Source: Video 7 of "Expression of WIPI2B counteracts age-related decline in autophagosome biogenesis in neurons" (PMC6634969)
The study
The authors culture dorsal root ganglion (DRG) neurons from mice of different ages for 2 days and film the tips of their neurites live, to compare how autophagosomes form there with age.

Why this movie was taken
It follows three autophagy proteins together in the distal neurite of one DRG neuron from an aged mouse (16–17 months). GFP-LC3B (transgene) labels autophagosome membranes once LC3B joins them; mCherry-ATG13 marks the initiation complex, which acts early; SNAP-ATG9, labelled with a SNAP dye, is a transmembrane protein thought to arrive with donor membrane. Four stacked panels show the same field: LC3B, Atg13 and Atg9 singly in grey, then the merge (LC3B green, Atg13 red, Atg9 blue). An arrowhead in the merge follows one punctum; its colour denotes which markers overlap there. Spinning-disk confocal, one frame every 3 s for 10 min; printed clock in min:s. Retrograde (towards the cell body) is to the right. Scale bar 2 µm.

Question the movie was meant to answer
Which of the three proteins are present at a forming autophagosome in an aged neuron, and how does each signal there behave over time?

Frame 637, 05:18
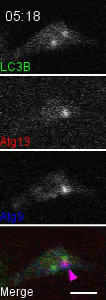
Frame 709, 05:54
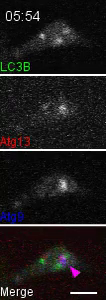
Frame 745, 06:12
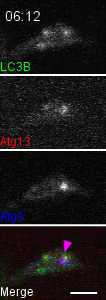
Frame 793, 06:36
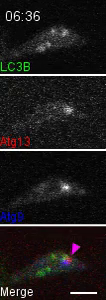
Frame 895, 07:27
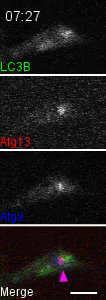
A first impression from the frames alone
A second ATG13 spot acquires LC3B and then loses ATG13, with no visible ATG9 concentration. Seen: a faint ATG13 spot stands alone near 05:39-05:42. An LC3B punctum lies beside it at 05:54 and shares its position at 06:00 and 06:12. ATG13 is much weaker after about 06:18 while LC3B remains. Over the same period the neighbouring ATG9-rich tracked site does not hand over. Established: ATG13 first, then LC3B, then loss of ATG13 is the productive order. Inference: the tip can still convert ATG13 sites, so the block is local to one site. Heavy ATG9 retention might mark the stalled site, and conversion may need only a few ATG9 vesicles, below detection here. The alternative is that a mobile LC3B punctum passed through an ATG13 patch.

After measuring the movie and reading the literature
Second start site seems to mature beside stalled one
In one old mouse neuron, a small second autophagosome start site gained the membrane marker LC3B and partly lost ATG13 without any ATG9 build-up, less than 2 µm from a stuck ATG9-rich site; the source paper already describes this pairing in other neurons, and the order of arrival here is not clean.

First, what did not hold. The reader described ATG13 standing alone, then gaining LC3B. In the pixels an LC3B peak lies one to two pixels away in the first two frames of the ATG13 spot, a closeness expected by chance in about 6% of positions. It comes from a nearby LC3B punctum that breaks up at that moment. A strict ATG13-first order is therefore not shown. The loss of ATG13 is also only partial: two measures fall by about half, a third is nearly flat (16.9 to 14.0).

What is there: neurons build autophagosomes at neurite tips. ATG13 marks a start site, LC3B coats the growing membrane, and ATG13 then leaves. In old neurons most sites stall with ATG9 retained. Beside the stalled site that Video 7 was published to show, a second ATG13 spot appears at 05:33, a little under half as bright, and exceeds essentially all other tip positions in all ten time points to 06:00. LC3B there rises sharply at 05:48-05:51 and then travels with it (r=0.92). Of ten LC3B tracks away from the stalled site, it carries the most ATG13. ATG9 is at background, although about 34 units would be expected in proportion to ATG13. A few vesicles would be missed.

I put an ordinary productive event at 60% and a fragment of an older LC3B punctum that carried or picked up ATG13 at 32%. A punctum crossing a fixed ATG13 patch is excluded.

Converting sites measured in the two other three-marker movies opened also lack ATG9 concentration: Video 5, beside a stalled site with ATG9 of about 60-100, and Video 3, with ATG5 in place of ATG13. In Video 5 ATG9 reads 19-27 in the first three tracked frames, so brief early ATG9 is possible. Only Video 5 shows the full pairing.

The source paper already reports this. It states that productive and stalled sites share one tip at both ages, shows a three-marker example, and plots ATG9 on about 0% of aged productive and 60% of stalled events. Its Fig. 4A stills skip this interval, so the event is unmarked but adds only one instance, in one neuron. In starved HEK293 cells about half of emerging ATG13 particles also lacked clear nearby ATG9 when filmed.

Seen: co-movement, LC3B rise, no ATG9 concentration. Untested: whether ATG9 retention causes stalling, whether the block is local, and whether a few ATG9 vesicles suffice.

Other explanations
(a) A fragment of a pre-existing LC3B punctum carried or picked up ATG13, about 32%. For: the punctum at (54-56,41) breaks up as ATG13 appears, with an LC3B peak 1-2 px away in the first two frames (6% by chance per frame). Against: LC3B at the spot then falls to 12-13 for three frames and rises to 53. The narrower version, an LC3B punctum crossing a fixed ATG13 patch, is excluded by co-movement.
(b) Noise, about 1%: against, 10 of 10 time points above essentially all controls.
(c) GFP bleed-through, about 2%: against, nine other LC3B tracks have ATG13 of only 1.0-11.6.
(d) ATG13 fall from bleaching or local focus, about 5%: the stable stalled site argues against bleaching; local movement out of focus cannot be tested.
(e) ATG9 present but faint: a proportional amount is excluded, a few vesicles are not.

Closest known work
PMC6634969 (source; opened): same marker order, same ATG9-poor productive sites, same coexistence with ATG9-rich stalled sites. Left as new: only one more unmarked instance, in an aged neuron with all three markers in one tip (the paper's three-marker same-tip example is young adult). PMC4987534 (Karanasios 2016; opened): in starved HEK293 cells about half of emerging ATG13 particles were near ATG9 vesicles when filmed live, though about 85% of fixed puncta co-localised with ATG9; so an ATG13 site without visible ATG9 is known. It does not treat stalling or neurons. Koyama-Honda 2013 and Orsi 2012 are cited by the source for transient ATG9 association; not found in searches, not opened.

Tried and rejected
Rejected: noise; bleed-through (nine ATG13-poor LC3B tracks); fixed ATG13 patch; bleaching. A 1-row offset of the LC3B panel was found and corrected.
Came out against the reading: strict ATG13-first order; ATG13 loss nearly flat on one LC3B track, 16.9 to 14.0; LC3B trend at the ATG13 spot not significant over the whole track (rho 0.32, p=0.14); in Video 5 the converting site reads ATG9 19-27 in the first three frames tracked, then mostly under 17.
Limits: the ATG13 tracker failed at 06:03 and that frame was left out of the correlations. Video 3 has no bright stalled site as an ATG9 positive control at the same scale; Videos 5 and 7 do. In Video 3 the tracker is unreliable after about frame 270.
Could not be run: z-stacks, raw-bit intensities, many neurons.

